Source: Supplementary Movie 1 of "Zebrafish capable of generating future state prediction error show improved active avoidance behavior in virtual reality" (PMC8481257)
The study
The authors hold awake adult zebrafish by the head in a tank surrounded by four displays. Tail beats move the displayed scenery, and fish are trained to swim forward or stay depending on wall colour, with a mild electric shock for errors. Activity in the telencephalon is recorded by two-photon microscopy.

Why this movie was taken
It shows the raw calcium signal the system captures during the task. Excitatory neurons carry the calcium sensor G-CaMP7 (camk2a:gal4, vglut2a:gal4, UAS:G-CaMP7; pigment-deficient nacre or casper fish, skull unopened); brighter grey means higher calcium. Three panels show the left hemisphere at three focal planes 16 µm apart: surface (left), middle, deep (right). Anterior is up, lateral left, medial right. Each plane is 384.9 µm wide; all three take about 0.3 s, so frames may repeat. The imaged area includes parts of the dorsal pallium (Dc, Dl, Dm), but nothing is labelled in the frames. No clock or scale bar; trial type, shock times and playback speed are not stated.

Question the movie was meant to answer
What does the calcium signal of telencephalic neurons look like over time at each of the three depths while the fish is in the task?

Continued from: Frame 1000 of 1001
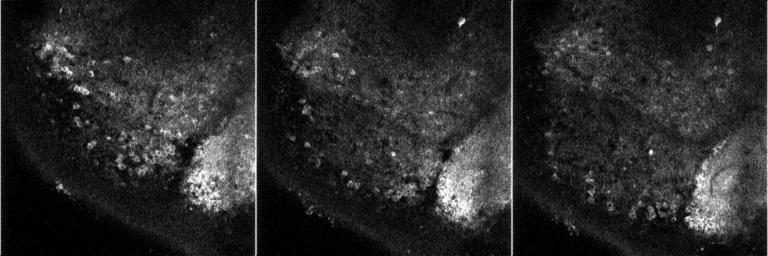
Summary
Excitatory neurons of the left pallium carry G-CaMP7, which brightens when spiking lets calcium in and dims as pumps and buffers clear it. Many somata show as rings, because the sensor is largely excluded from nuclei, around finer neuropil signal. Times are frame numbers, as no clock is shown.

Until about 225, a few neurons fired on separate schedules. From 227 to the end, the faint light outside the brain dropped 19 times, most often every 42-44 frames and usually for about 18 frames; the likeliest cause is display light changing as walls turn from white to a trial colour. A large boundary burst opened the first episode, lateral before medial (229-241). After that the pallium moved between three states: an anteromedial spot and a deep soma between episodes; a burst set of about a dozen cells when the light fell to a shallower level (for example 309-327, 351-369, 479-499, 911-929); and an anterolateral and a border deep cell when it fell lower (265-285, 437-467, 567-585, 867-885). Boundary sweeps also occurred at 455-469 and 723-741. Dense posteromedial somata stayed bright throughout.

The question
At every depth, the signal is a patchy, stable baseline with sparse, cell-specific brightening that follows the probable trial cycle. The surface shows the most distinct somata: strong rows in the burst (235) and four burst-set cells in medial neuropil, beside the cleft and posteriorly. The middle plane has a matching lateral row, the spot, a boundary cell and a posterior soma that flashes as most burst-set episodes end (325, 367, 411, 497). The deep plane has fewer resolved somata but the clearest switching, with far anterior cells in one state and the anterolateral and border cells in the other. Several signals recur at matching places in the middle and deep planes (1, 631, 1000). Focus shift explains little: resting tissue looks the same in every state, and in-plane shifts stay below 1 µm. Absolute kinetics, the actual wall colours, tail beats and shocks are not shown.

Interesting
First, two exclusive sets follow two levels of stray light, and both fire in succession in one episode when the light steps down midway (781-799). They probably encode trial type, and that episode may be a success in which the walls changed colour. The tissue also shifts slightly at burst-set onsets and hardly at the others, so movement may contribute. I am confident of the match to light level, less of its meaning. Tests: align with logged wall colour and tail beats, and decouple colour from swimming.

Second, the posterior middle-plane soma fires as most burst-set episodes end but not in the episode that changed midway, with one weaker flash in the other type (967). It could signal failure, shock or the return of white walls. I have moderate confidence in the pattern and little in its cause. Tests: compare shocked, omitted-shock and successful trials.

Third, boundary neurons ignite as clusters at a trial onset (229) but also between trials (455-469, 723-735), while dense posteromedial somata change by about 1% on average. Local excitation, internal state or anticipation could drive the clusters; strong expression or tonic firing could explain the somata. Few of their pixels are saturated, so I am fairly sure of their stability. Tests: stimulate or silence the lateral cells, and record electrically from the posteromedial somata.

